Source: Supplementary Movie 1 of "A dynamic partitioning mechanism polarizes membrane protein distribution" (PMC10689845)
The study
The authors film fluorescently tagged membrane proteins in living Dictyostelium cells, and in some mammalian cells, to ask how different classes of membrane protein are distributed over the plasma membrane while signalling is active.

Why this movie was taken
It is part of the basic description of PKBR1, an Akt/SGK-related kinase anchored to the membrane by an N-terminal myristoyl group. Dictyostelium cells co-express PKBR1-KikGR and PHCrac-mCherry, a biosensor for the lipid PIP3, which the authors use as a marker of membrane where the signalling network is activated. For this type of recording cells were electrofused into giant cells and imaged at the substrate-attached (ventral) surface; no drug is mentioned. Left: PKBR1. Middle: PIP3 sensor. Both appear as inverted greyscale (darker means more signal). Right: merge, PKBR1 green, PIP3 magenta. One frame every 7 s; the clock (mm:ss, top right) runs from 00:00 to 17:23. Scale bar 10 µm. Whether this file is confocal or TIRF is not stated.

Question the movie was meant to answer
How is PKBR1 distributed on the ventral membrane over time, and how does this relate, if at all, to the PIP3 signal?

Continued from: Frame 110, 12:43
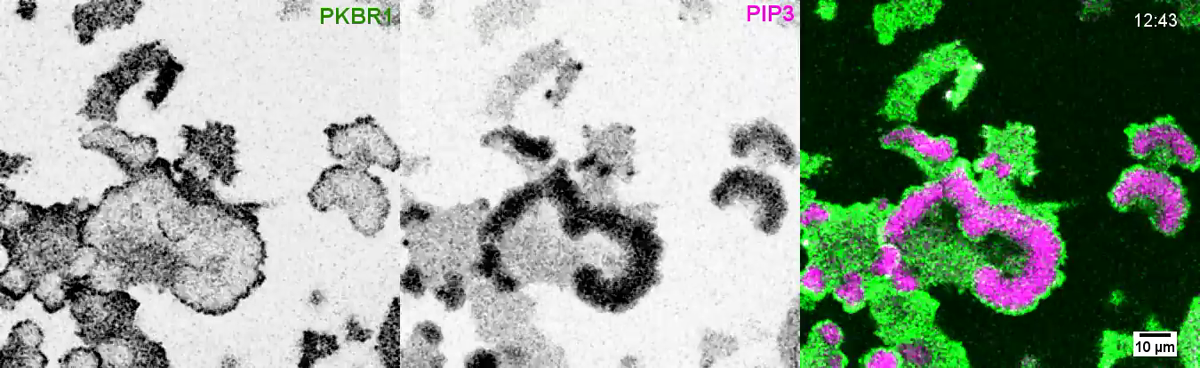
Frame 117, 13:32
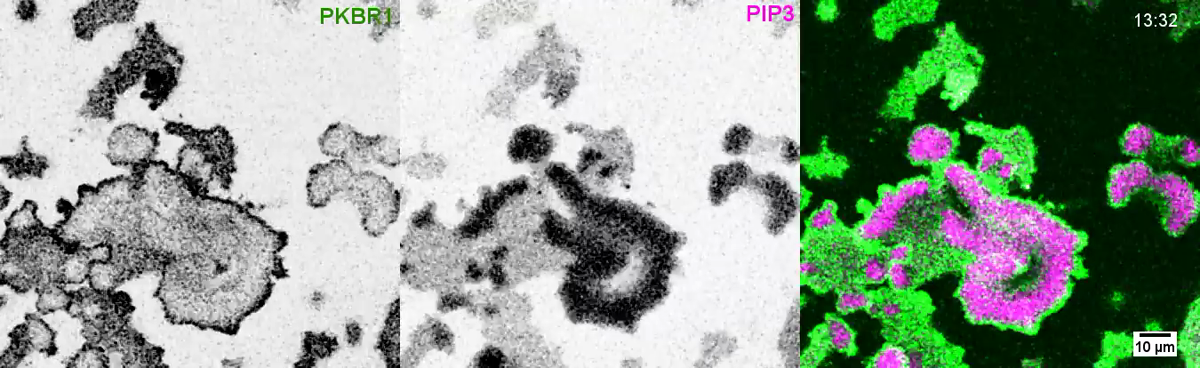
The giant cell's recovered membrane is being re-excited, turning the buckle into a wave front in its own right. The buckle pushes roughly 10 µm into the old core while the outer margin beside it fills outward, so cell-shape change cannot be the main cause of the bend. It meets the curling free end between 12:57 and 13:18, closing the hook around a PIP3-poor pocket that is probably still refractory. A cleft then clears of PIP3 between the buckle and the upper marginal band, and PIP3 dims between the fronts, as expected where membrane shuts off behind diverging waves.

PKBR1 is displaced from much of the core the new front enters, but reappears within the enclosed pocket by 13:32, again late. It may also be rising where PIP3 is only partly dimmed.

The arch breaks near its apex, leaving the far limb as a separate band that advances about 5 µm while its lower end fragments. The tip lobe rounds into a PIP3-filled, PKBR1-rimmed disc by 13:18 as its neck to the giant cell is all but lost, so it may be separating.

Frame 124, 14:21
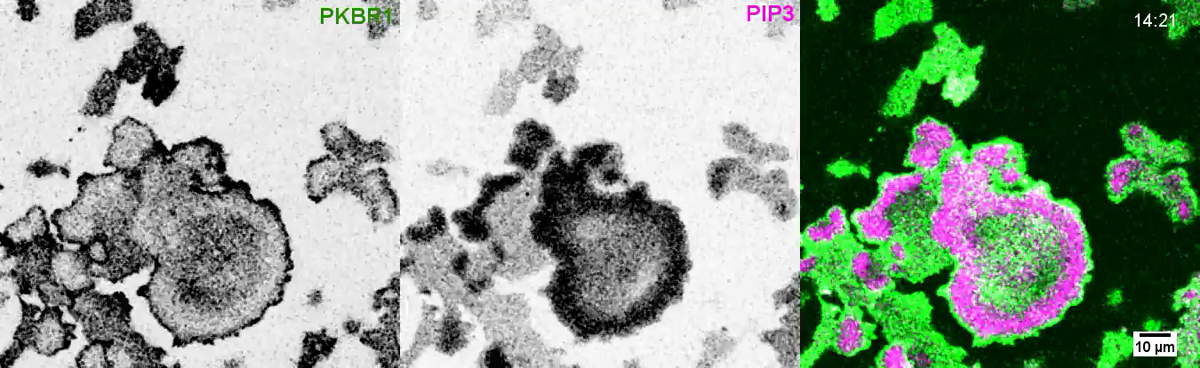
The giant cell's re-entrant fronts join into one near-complete marginal ring, and the membrane inside shuts down. The buckle and the upper band converge from 13:46 and seal the cleft by about 14:00, probably by recruiting the membrane between them; a small PIP3-poor remnant stays enclosed. The curled inner arm then dims instead of rotating on, so the spiral-like behaviour I suggested was short-lived, probably because the arm met refractory membrane. With PIP3 now ringing it, the cell rounds into a disc as its upper outer margin fills out by several micrometres, consistent with actin-driven spreading.

PKBR1 returns across the core from about 14:00 while PIP3 there is only partly lowered, supporting recovery before activation fully ends, as in the earlier broad wave.

The upper knob's spots grow and meet the ring by 14:14, through either continuity or close apposition. The far limb breaks into separate lobes. In the distant cells, the PIP3 crescents fade as PKBR1 refills their bases and they narrow, again coupling shutdown to retraction.

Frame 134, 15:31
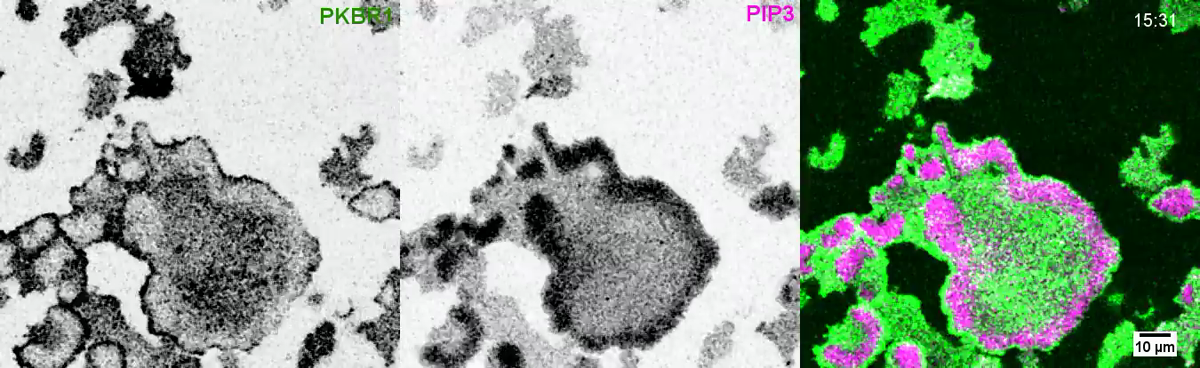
The giant cell's activation zone leaves the interior and persists as a travelling band at its edge. From about 14:42 PIP3 drains from the junction with the upper lobe, joining that cleared zone to the main core by 15:17, probably as delayed inhibition and PTEN overtake positive feedback. PKBR1 spreads across the enlarged core and into this junction while PIP3 is still falling there, but stays weak beneath the band.

The outer margin carries the band forward by 8–9 µm, and the notch below the upper lobe fills in, consistent with actin-driven spreading. The band also narrows and weakens along the outer flank, while on the side facing the neighbouring cells it breaks to leave a compact PIP3 patch with its own PKBR1 gap. The PIP3-low membrane across the bay withdraws, and the upper knob shrinks to a finger and spots.

One distant cell re-ignites: a terminal focus seen by 14:56 fills an oval lobe, pushing PKBR1 to its rim, while the quiescent part narrows. Its earlier shutdown was therefore temporary.

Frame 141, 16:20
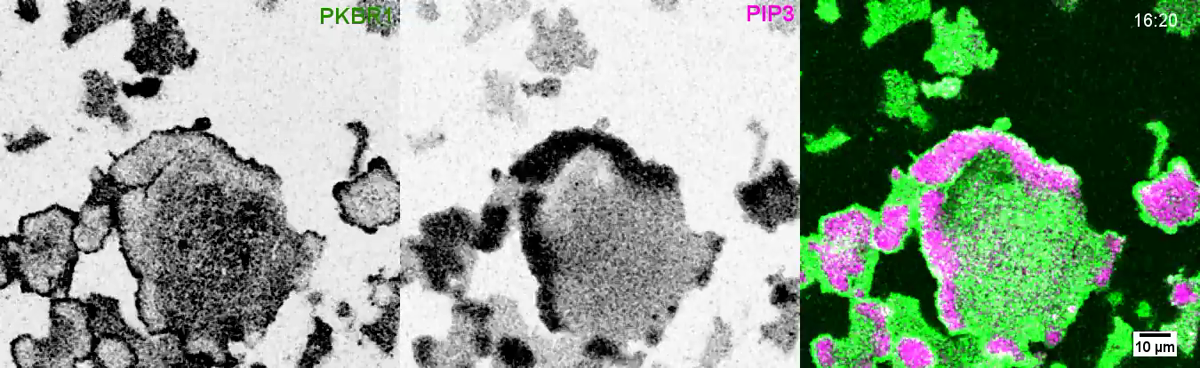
The giant cell repolarises: its outer and lower margins switch off while the upper margin and the side facing its neighbours become one broad front. PIP3 thins along the outer flank and is nearly gone there by 16:06, surviving at a small horn and in spots below. The flank scallops and draws in by several micrometres by 16:20, so shutdown again leads withdrawal. Meanwhile the upper patches join into a thick arc by about 15:52. The compact patch facing the neighbours elongates and reconnects with the lower band, and the margin there fills out by roughly 5 µm, probably through actin assembly. A narrow PKBR1-positive gap still divides arc and band, perhaps a fold or cell border.

PKBR1 covers the deactivated outer base and stays weak beneath the fronts. A growing pocket just inside the arc lacks both signals. Here the sensor falls even further below its quiescent level than PKBR1 does, so a lifted base or displaced cytosol behind the front is a better explanation than slow PKBR1 return alone.

The re-ignited distant cell expands its PIP3-filled lobe as its quiescent part thins to a tail, and PIP3 patches in the small neighbours coalesce.

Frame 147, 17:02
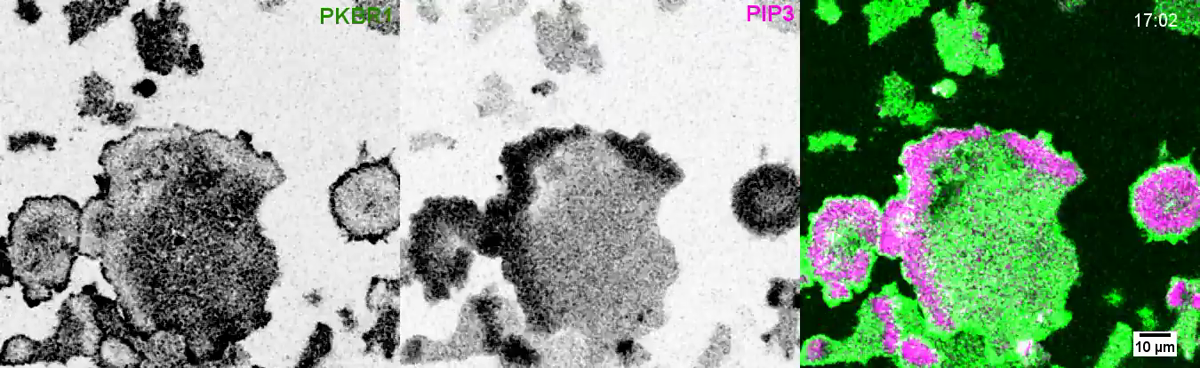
The giant cell finishes repolarising: its front becomes nearly continuous along the upper margin and the side facing its neighbours, while the outer flank collapses. The arc and the band below it join by about 16:41, and the PKBR1-positive gap between them shifts inward and is lost by 17:02. A closing fold therefore fits better than a lasting cell border. PIP3 briefly bulges into the core at this junction, then mostly clears, perhaps because the membrane inside was still refractory.

The outer horn loses its PIP3 by about 16:48 while its tip barely moves, then snaps back about 13 µm within 15 s, so shutdown again precedes withdrawal, probably under cortical tension. The opposite margin advances about 5 µm.

PKBR1 refills most of the pocket behind the arc, leaving a small remnant low in both signals. The arc itself thins and breaks near its apex.

In the small neighbour, PIP3 opens from a patch into a horseshoe with PKBR1 returning inside. The distant cell absorbs or sheds its tail and rounds into a PIP3-rich disc, now dimming centrally.

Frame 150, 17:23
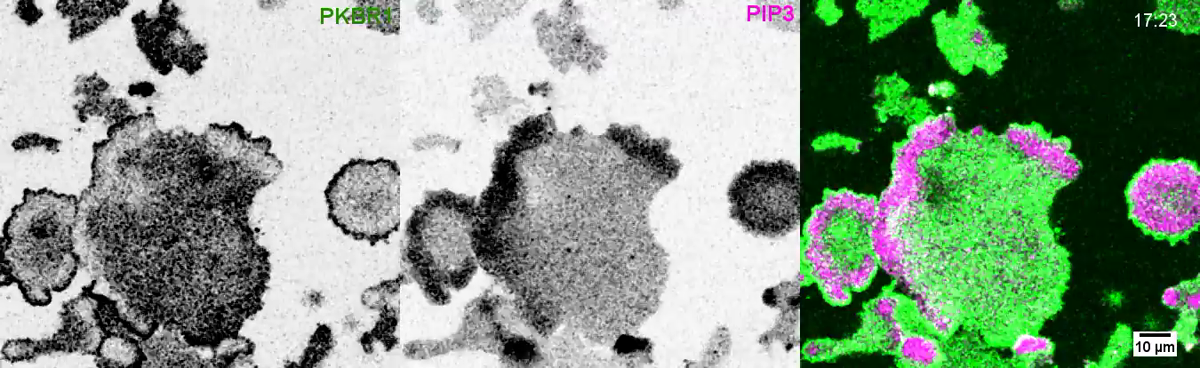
The giant cell's front splits at the apex into two arcs, each still driving its own stretch of margin. PIP3 disappears between them by 17:16 except for a tiny focus. The larger arc's free end pushes outward about 5 µm while the nearly PIP3-free apex stays put, as expected if front-state membrane locally supports actin assembly. On the side facing the neighbour, a PIP3-filled lobe until recently fenced off by a PKBR1 rim opens into the body by 17:09, through a closing fold or a fusion, and the notch beneath it closes by 17:16. Further down the band thins, and the quiescent outer flank creeps inward.

PKBR1 stays weak beneath both arcs and largely refills the pocket behind the larger one. In the small neighbour, the core widens as PIP3 clears from the side facing the giant cell, and PKBR1 returns there. A PIP3 patch also grows at the giant cell's lower edge, possibly in a separate small cell.

Throughout the recording, then, PKBR1 reversibly vacates activated membrane. Its return sometimes seems late, but mostly in zones where the sensor also falls below its quiescent level. Lateral redistribution and exchange with the cytosol remain unresolved.

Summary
The giant cell's ventral membrane behaves as an excitable sheet that switches locally between a PIP3-rich, front-like state and a quiescent, PKBR1-rich state. Ras/PI3K feedback probably spreads activation, and delayed inhibition with PTEN probably ends it. An interior patch grew by 01:10 and opened into a ring by 02:13. It met other waves near 03:02, where the fronts died instead of crossing. Activity then survived as a marginal band (05:36), whose loss preceded retraction of the upper margin by about 20 µm from about 05:50. A lower front and a tip lobe followed, and the lobe cleared from its centre by 09:20. An arch curled into a hook and re-entered recovered membrane (12:22–13:32), then joined into a marginal ring by 14:21. The cell finally repolarised, ending with two arcs at 17:23. Margins usually advanced under PIP3 and withdrew after losing it, probably through actin assembly and cortical tension. PKBR1 repeatedly left activated membrane and returned as it shut down.

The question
PKBR1 is dynamic and largely complementary to PIP3: it covers quiescent ventral membrane, becomes depleted in active zones and returns afterwards. The movie answers this descriptive question clearly. It shows at 00:00–01:10 (PKBR1 gap widening with the patch), 05:36 (pale under the band), 09:20 (returning in the ring's core), 13:32 and 17:23 (weak beneath the arcs). Across the recording, PKBR1 signal in PIP3-rich ventral membrane is about 60% of that in PIP3-poor membrane. In the study's cAR1 recording the receptor's signal is about 90%, so lifted membrane alone is unlikely to explain the depletion. Complementarity is not exact: return can appear to lag PIP3 loss, sometimes begins while PIP3 is still falling, and PKBR1 persists at rims of active lobes. The movie does not show how PKBR1 redistributes, whether PIP3 causes it, or whether the kinase is active where PKBR1 is enriched. In the companion recording, the first 150 residues of PKBR1 are also depleted under PIP3, so much of the pattern probably does not need the rest of the kinase.

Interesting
First, membrane just behind large waves lacks both signals. There the PIP3 sensor falls to roughly a fifth to a half of its quiescent level, often by about as much as PKBR1. Slow PKBR1 diffusion or rebinding could contribute, but so could a lifted base or displaced cytosol, so I am confident of the pattern but not that PKBR1 itself lags. A uniform membrane marker in the same cell would test this. Photoconverting the KikGR tag in quiescent membrane ahead of a wave, with a spectrally separate PIP3 sensor, would distinguish lateral movement from cytosolic exchange.

Second, PIP3 loss precedes withdrawal (about 05:43–06:25; the horn near 16:48, which stayed in place while PIP3 faded and then moved about 13 µm in under 15 s). Signalling may restrain contraction as well as promote protrusion. I am fairly sure of the order but not of causality. PI3K could be inhibited acutely while imaging actin and myosin II.

Third, waves annihilate, yet later curl into recovered membrane (12:22–13:32). This suggests a refractory period, as inferred from colliding waves that do not cross in other giant Dictyostelium cells (PMC8942472); I am moderately sure, because changing cell shape complicates it. Paired optogenetic Ras pulses at varied intervals could measure it.

